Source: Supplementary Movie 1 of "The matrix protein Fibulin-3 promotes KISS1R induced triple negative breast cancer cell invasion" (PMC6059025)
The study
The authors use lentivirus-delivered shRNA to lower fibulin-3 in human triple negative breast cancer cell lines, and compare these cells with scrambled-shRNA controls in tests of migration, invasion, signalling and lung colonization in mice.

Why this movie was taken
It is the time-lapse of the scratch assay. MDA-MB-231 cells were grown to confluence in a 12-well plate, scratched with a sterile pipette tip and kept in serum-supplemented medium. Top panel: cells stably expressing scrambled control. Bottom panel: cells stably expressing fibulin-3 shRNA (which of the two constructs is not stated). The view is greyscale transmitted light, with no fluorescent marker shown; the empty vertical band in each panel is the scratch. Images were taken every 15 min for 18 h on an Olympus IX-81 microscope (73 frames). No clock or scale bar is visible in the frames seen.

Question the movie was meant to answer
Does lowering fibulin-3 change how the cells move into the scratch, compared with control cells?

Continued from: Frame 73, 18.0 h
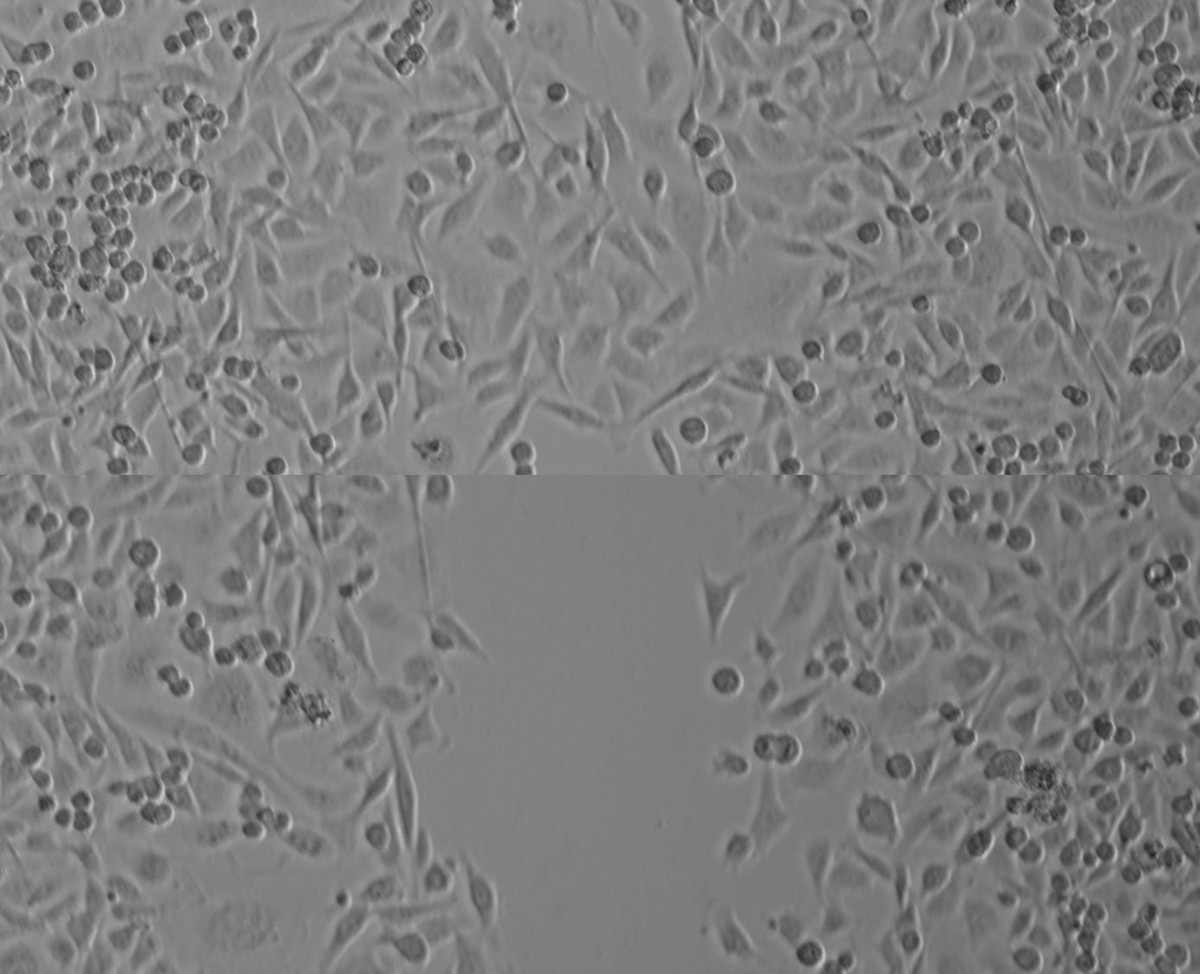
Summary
Scraping freed two edges of loosely connected MDA-MB-231 cells, which then crawled inward largely as individuals by protruding, pulling the body forward and releasing the rear. Leaders changed often. Many rounded, divided and respread, some within about half an hour, while others rounded briefly without dividing and neighbours filled the space behind them.

By 6.8 h control cells had closed about half their gap and knockdown cells about a quarter. By 11.0 h the control gap was a strip about 30% of its starting width. A first cell reached across at about 13.2 h, contact stayed loose while cells there rounded, and a populated bridge formed by 15.2 to 16.2 h. By 18.0 h overlapping cells filled most of the wound.

Knockdown cells protruded, divided and respread too, but roughly half their gap remained at 18.0 h. Their two edges lagged at different times. The dense right edge had gone about half as far as the control's right edge by 6.8 h, then nearly kept pace with it to 13.2 h. The sparser left edge started almost as fast as the control's, nearly stood still from about 5 to 10 h, then crept on. Cells in both panels died by blebbing. Division may help fill the wound, but the early control lead came mainly from migration.

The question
Yes, in this movie: cells with lowered fibulin-3 enter the scratch more slowly than controls. The difference is visible by 2.2 h. More than half of the final difference in percent closure is present by 6.8 h, and it is largest at 18.0 h, far exceeding the roughly 9% difference in starting width. Motility is reduced, not abolished. Division is visible in both populations, so complete growth arrest is not the explanation, though division rates were not compared. Sparse packing cannot explain it all, because the dense right knockdown edge lagged most at the start.

As a comparison of closure the answer is clear; as evidence about fibulin-3 it is partial. There is one field per condition and one unspecified shRNA, with no rescue. In other work, lowering fibulin-3 (EFEMP1) with two shRNAs also reduced migration and invasion of MDA-MB-231 cells in trans-well assays (PMC13187162). Speed, persistence and adhesion cannot be separated without tracking.

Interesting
The knockdown's left edge nearly stalls from about 5 to 10 h while its right edge keeps advancing, and many left-edge cells later lie as spindles parallel to the gap. They may orient poorly towards free space, or low density may remove the crowding that drives them outward. Confidence is good for the stall, moderate for the alignment, low for the cause. Track cells and stain Golgi and focal adhesions at matched density, with and without added fibulin-3.

Several giant flat cells sit in the left knockdown sheet. One blebbed and died at 7.0 h, while at least two others stayed almost in place for 18 h. They could be polyploid or senescent, and may obstruct or thin the sheet. Large flat cells also appear in the right knockdown and right control sheets, so the movie does not tie them to the knockdown; measure DNA content and senescence markers across many fields and both shRNAs.

Leaders often divide at the front and their daughters resume spreading. Division may therefore interrupt local advance and hand over leadership. The sequence is clear, its effect on closure uncertain; compare wounds with and without a cell-cycle inhibitor, tracking daughters with a nuclear label.

